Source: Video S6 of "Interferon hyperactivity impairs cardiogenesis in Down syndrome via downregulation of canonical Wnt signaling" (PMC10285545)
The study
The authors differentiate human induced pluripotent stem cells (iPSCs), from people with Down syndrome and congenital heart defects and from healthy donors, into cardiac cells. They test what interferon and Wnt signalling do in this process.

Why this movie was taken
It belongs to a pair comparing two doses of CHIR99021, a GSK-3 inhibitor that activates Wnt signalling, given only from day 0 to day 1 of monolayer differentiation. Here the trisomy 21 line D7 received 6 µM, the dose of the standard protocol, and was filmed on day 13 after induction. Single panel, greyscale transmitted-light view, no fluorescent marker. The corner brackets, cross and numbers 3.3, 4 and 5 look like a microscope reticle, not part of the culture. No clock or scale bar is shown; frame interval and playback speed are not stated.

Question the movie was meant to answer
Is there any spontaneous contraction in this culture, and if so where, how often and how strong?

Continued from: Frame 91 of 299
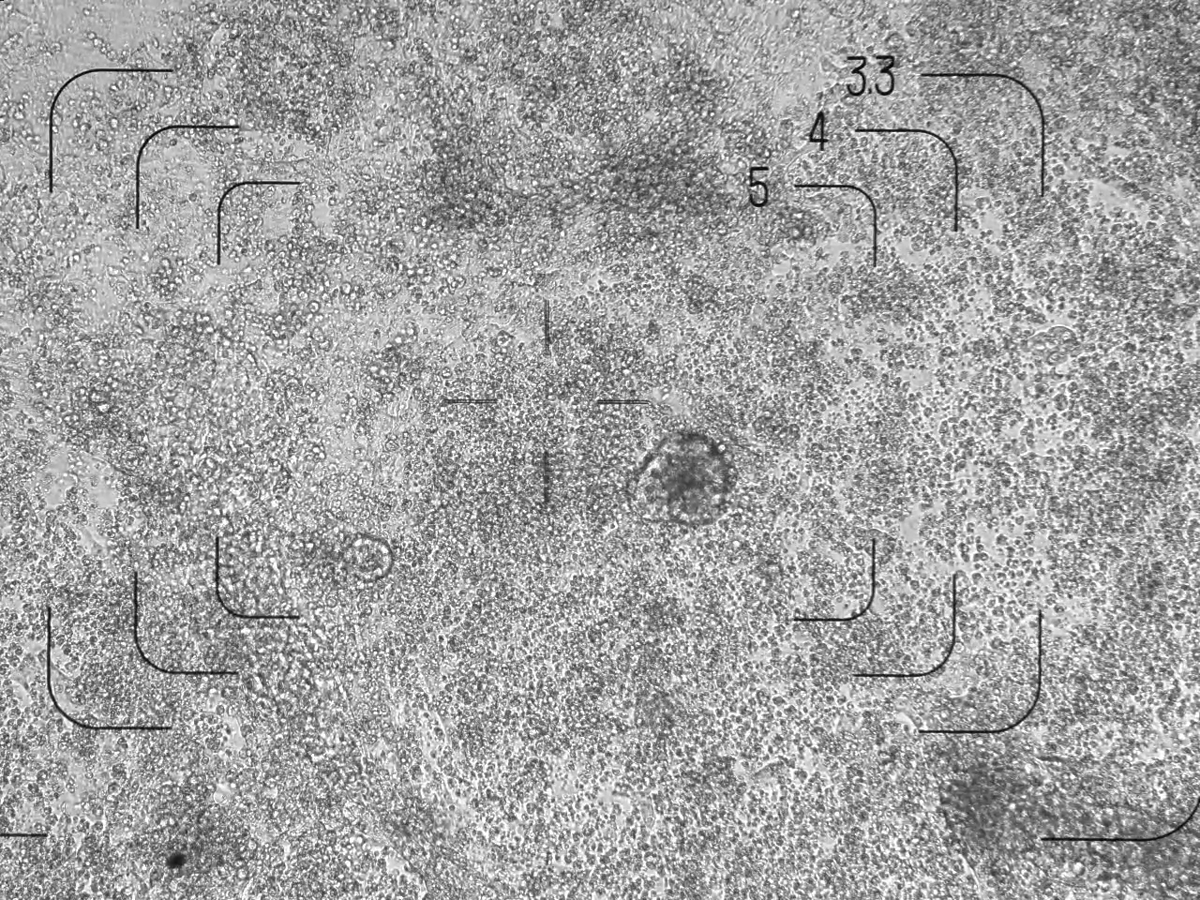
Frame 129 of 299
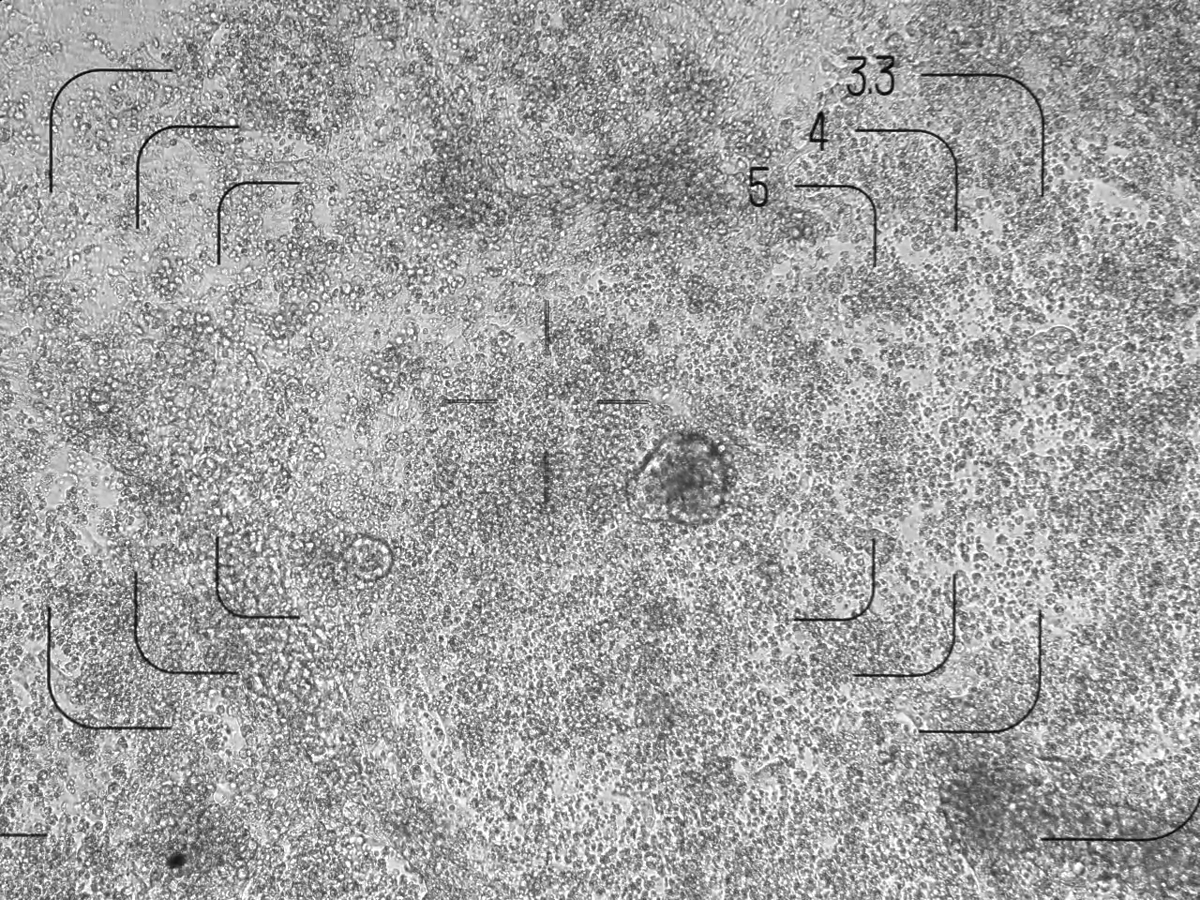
The culture beats a fourth time. Contraction starts at frame 97, peaks at frame 100 and is mostly released by frame 103, followed by rest to frame 129. This interval, 39 frames or 1.3 seconds at ordinary video rate, is the longest so far, so the rhythm is somewhat irregular while the strength of each pull stays constant. That combination suggests that the timing of the leading pacemaker-like cells varies but that, once triggered, the whole active group responds.

The pull is not uniform. The sheet on the smaller body's side moves toward the nearer thick patch, and the farther thick patch moves toward it from the other side, so the strongest shortening is probably around and between them. The dark clustered cells beside the large body stay in register with the pale gaps, and the force stops short of them.

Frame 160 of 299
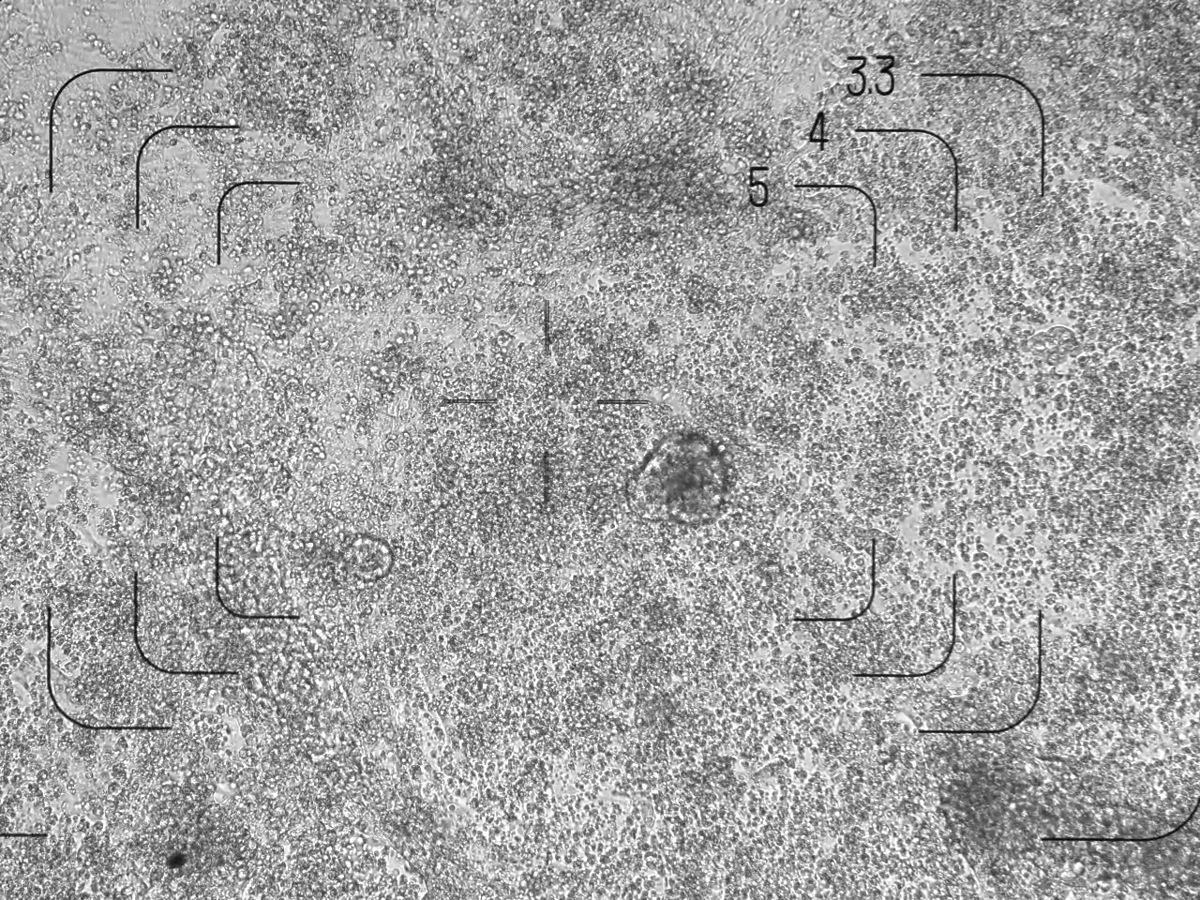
The culture beats again soon after this interval opens. Contraction starts at frame 130, peaks at frame 133 and is mostly over by frame 136, 33 frames after the previous peak; the sheet then rests to frame 160. The thick patches, where piled-up cardiomyocytes could add their force, are among the strongest movers.

Within a beat, much of the sheet between the smaller body and the thick patches begins to move first. Parts of the farther thick patch, the smooth corner of the view and the large rounded body follow up to about one frame later, a few hundredths of a second at ordinary video rate. This order fits an impulse spreading through gap junctions, although in other iPSC-derived sheets the first cells to move were not always the first excited [PMC7511828], and late areas may simply be pulled. The dark clustered cells beyond the large body remain passive and still.

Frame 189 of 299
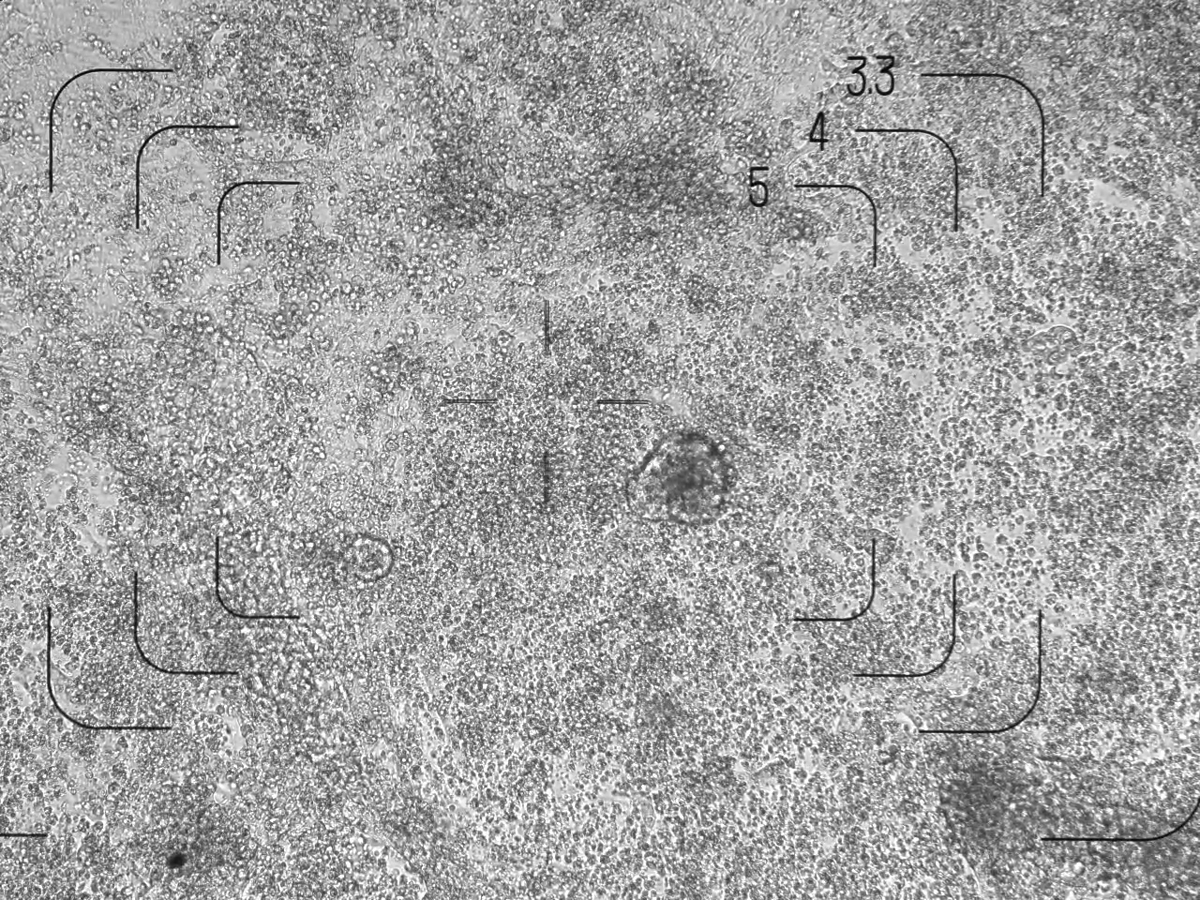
The culture makes its sixth beat, starting at frame 166, peaking at frame 169 and mostly relaxed by frame 172. The interval is 36 frames, about 1.2 seconds at ordinary video rate, and the pull reaches the same size as before, so there is no sign of fatigue or of force building up from beat to beat. The sheet on the smaller body's side, the two thick patches, the large rounded body and a small thick area in the corner beyond the dark cells all take part.

That far thick area moves at almost the same time as the main group, although the dark clustered cells between them do not visibly move. It is probably reached by conduction around or through the still region, perhaps in cells too weak to shorten visibly. Among the dark cells, a faint oval outline, perhaps a thin-walled cyst or folded bit of the layer, keeps its shape.

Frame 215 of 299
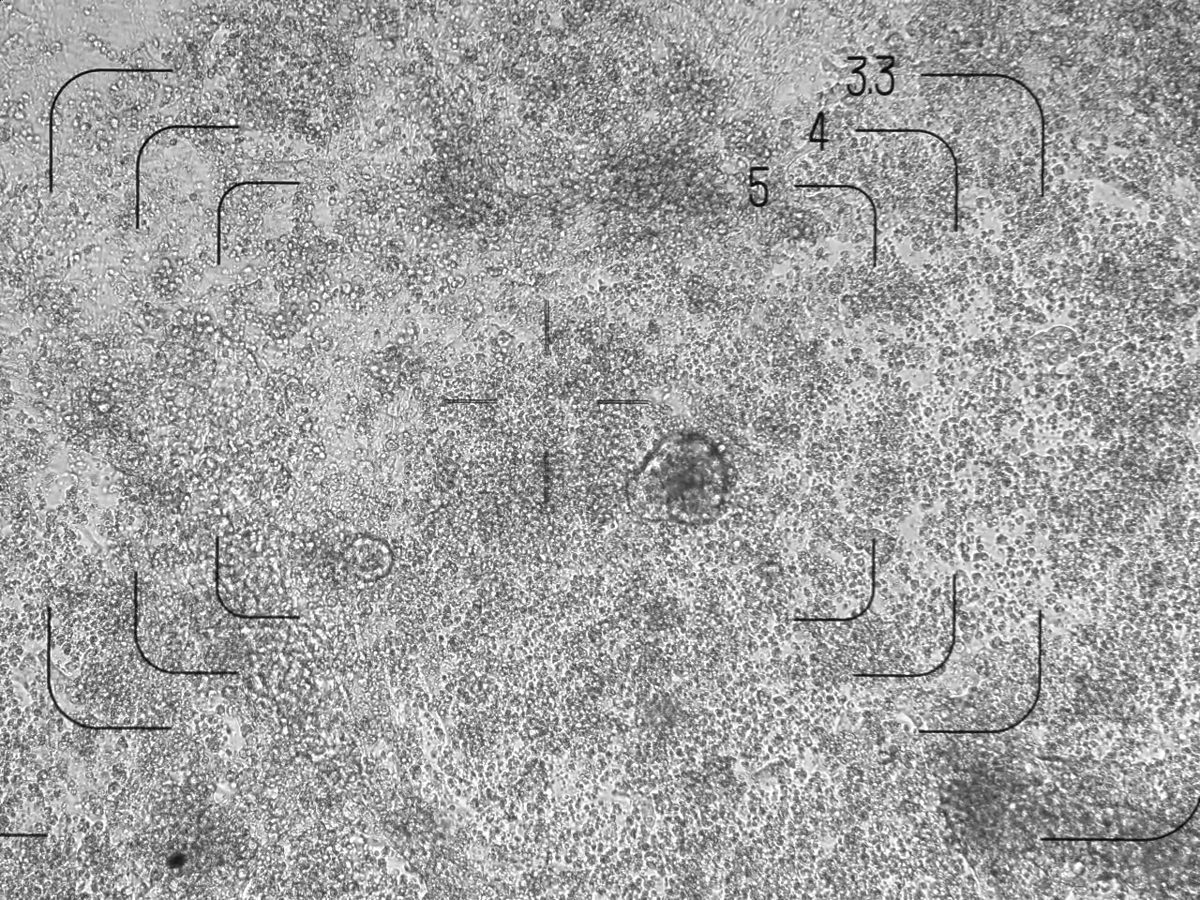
The culture makes its seventh beat, starting at frame 195, peaking at frame 198 and mostly relaxed by frame 201, then rests to frame 215. The interval shortens to 29 frames, about one second at ordinary video rate, and the size of the pull is unchanged. A change of rate without a change of strength again points to variable pacemaker timing rather than failing contraction.

After the recoil, the active cells return to essentially the positions they held before the beat, so the sheet behaves elastically and no lasting tension, as in a calcium-overloaded contracture, is building up. The dark clustered cells beside the large body, their pale gaps and the thin oval outline stay in register throughout, which marks them as outside the working tissue.

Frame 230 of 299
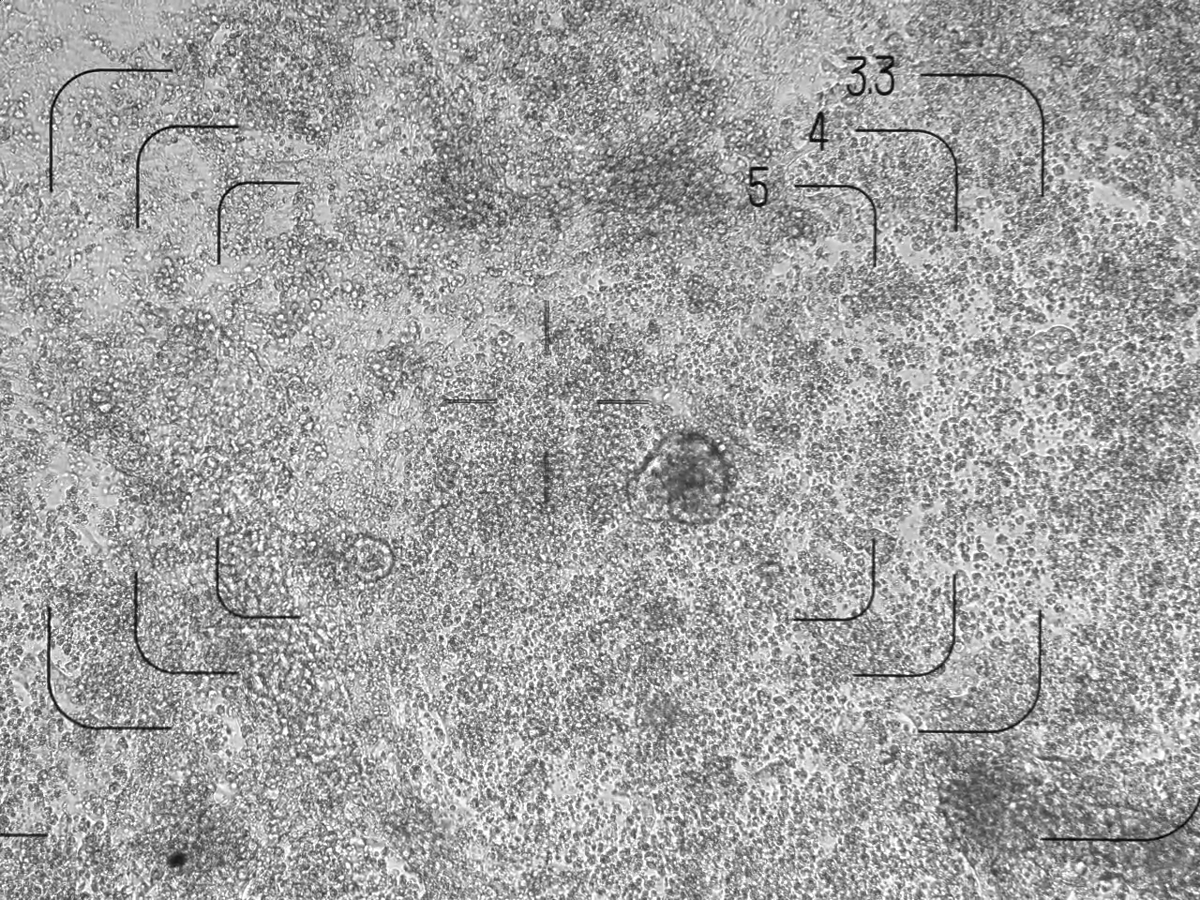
The culture begins its eighth beat at frame 228 and is close to its peak at frame 230. The onset comes 33 frames after the previous one, about 1.1 seconds at ordinary video rate. On the side of the smaller rounded body away from the large one, where the picture changes most, the cells are moving together toward the thick patches, so the change there is contraction as well as encoding.

This region also shows what the layer is made of. Some pale patches carry fine, roughly parallel streaks, so at least some are probably covered by thin, spread cells, with rounder cells packed around or lying on them. Such flat cells could be stromal or other non-cardiac derivatives, but shape alone cannot identify them. Movement alone does not make every cell here a cardiomyocote, since passive cells attached to shortening neighbours are dragged along.

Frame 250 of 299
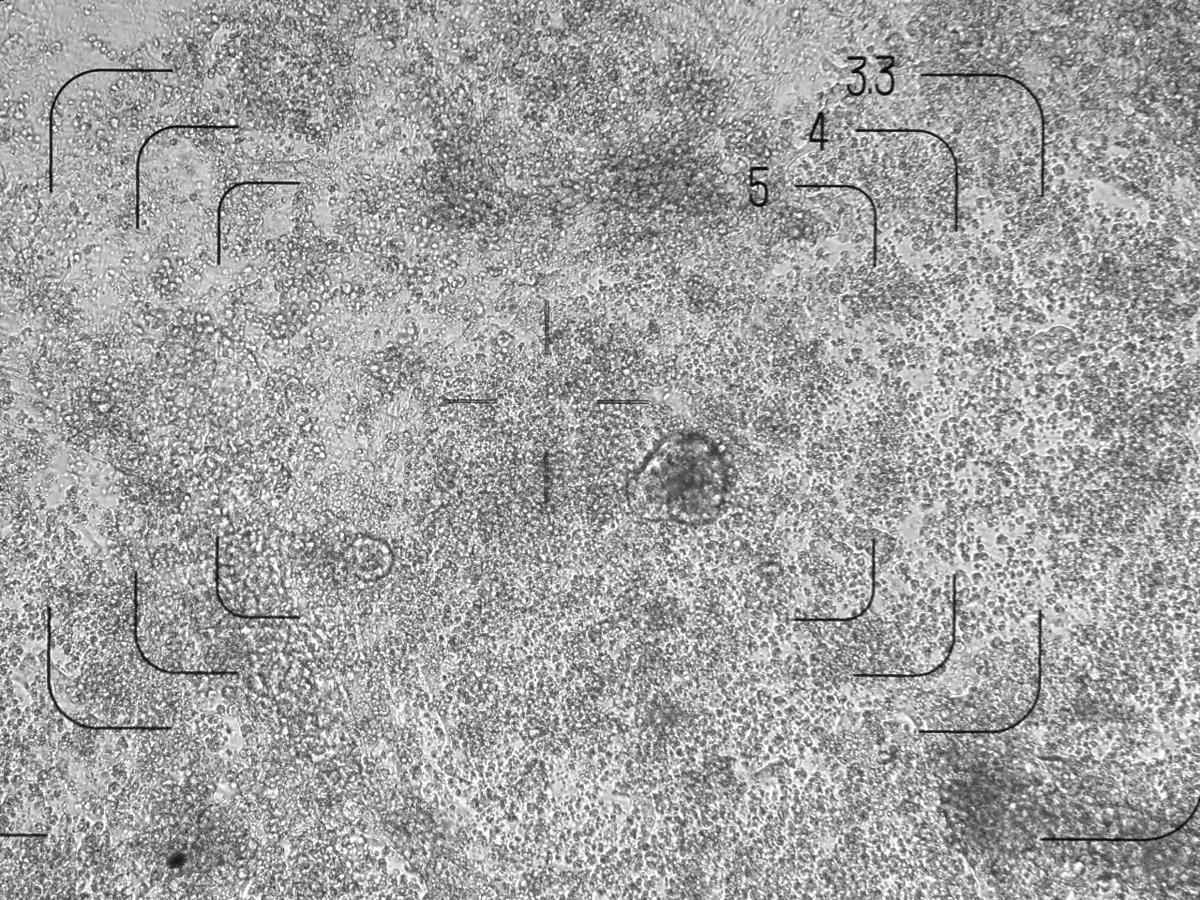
The eighth contraction peaks at frames 230 to 231 and relaxes, mostly by frame 234; the sheet then rests to frame 250. On the active side, the bright round cells, their darker clusters and the pale areas between them slide back together and return to the same arrangement.

Many of the round cells look as if they sit on top of the flatter layer. They travel with the layer rather than lagging or rocking independently, so they are either part of the contracting tissue or held firmly enough to ride on it. This does not tell living from dying cells. The clusters beyond the large body look broadly similar in transmitted light but do not move at all, so appearance here is a poor guide to which cells contract.

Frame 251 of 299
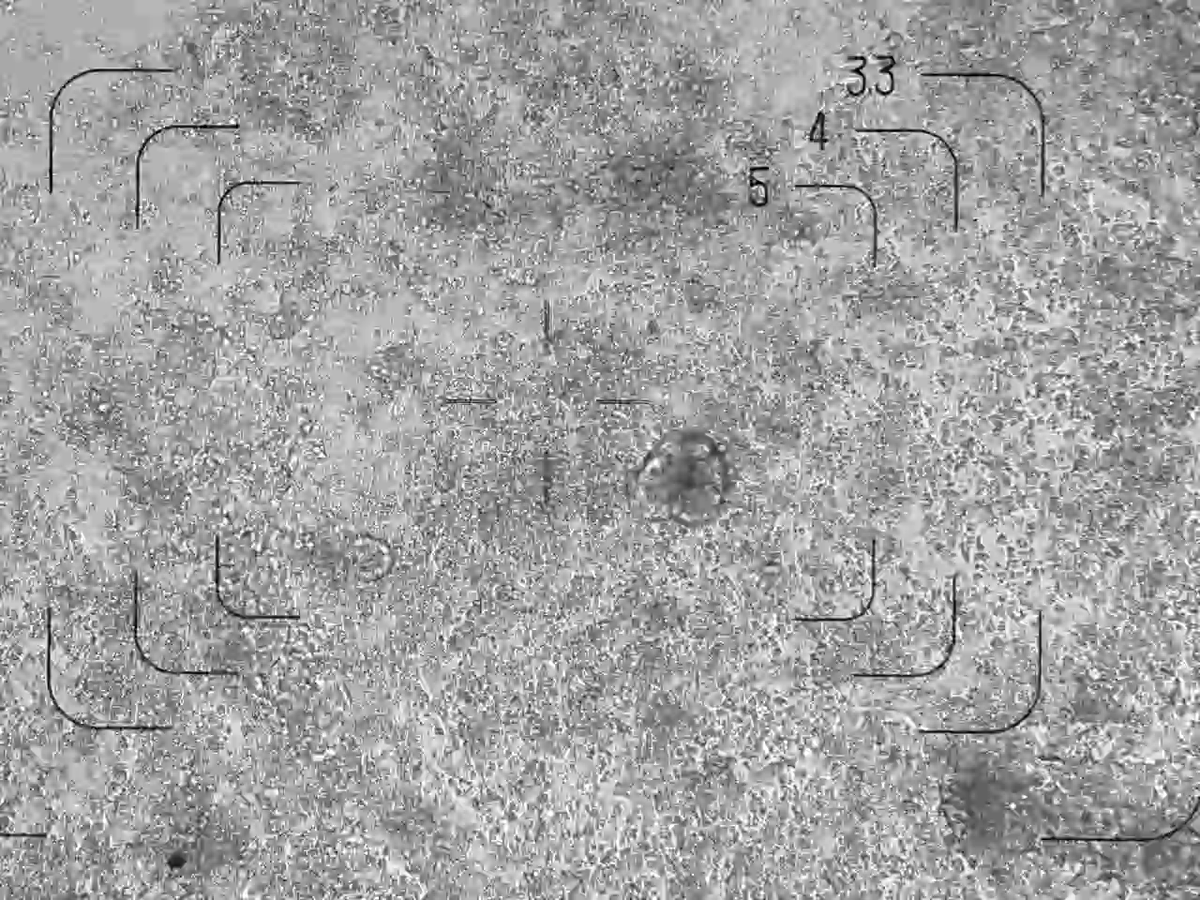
The culture is resting between beats from frame 250 to 251, about 20 frames after its last peak. The large rounded body, the smaller one and the thick patches keep their positions. The individual round cells seem to dissolve into streaks across the whole field at once, but this is a video encoding refresh: the fixed reticle loses fine detail in the same frame. Lysis, detachment or the start of a beat would displace one region relative to another, as each earlier contraction did, and none of that is seen.

The outlines of small cells are too degraded to follow for this moment, so a weak local twitch could be hidden. The pause itself is expected, because the shortest interval so far has been longer than 20 frames.

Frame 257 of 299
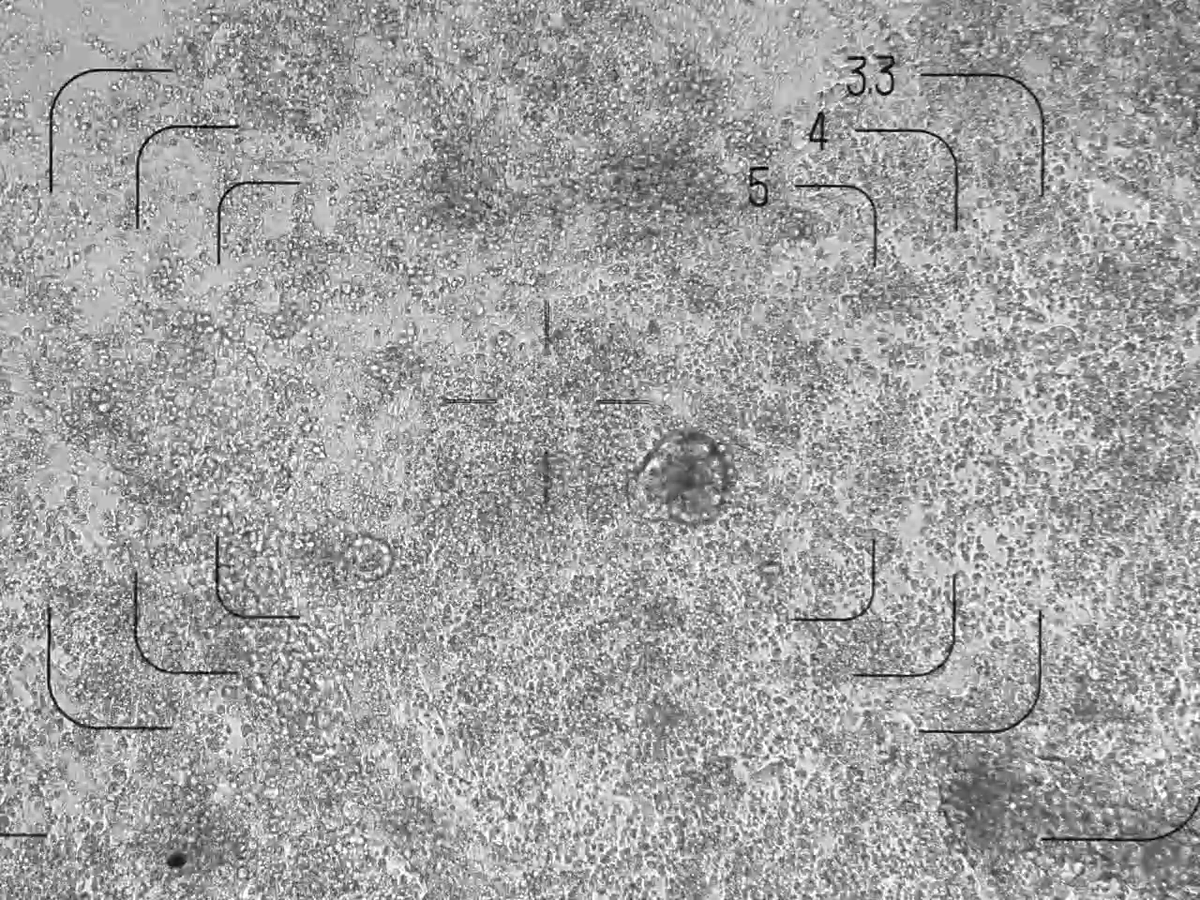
The sheet stays in diastole as its fine detail returns between frames 251 and 257. The round cells and dark clusters reappear with the same gaps between them, and the two rounded bodies and the thick patches keep their positions. The sharpening comes across the whole field, mostly by frame 254, and is the encoding recovering, not cells rounding up or multiplying.

No cells are seen drifting back, so the blur did not conceal a beat; earlier recoils in this culture took several frames and would still be under way. About 26 frames have now passed since the last peak, close to the shortest interval so far, so another contraction is due soon if the rhythm holds.

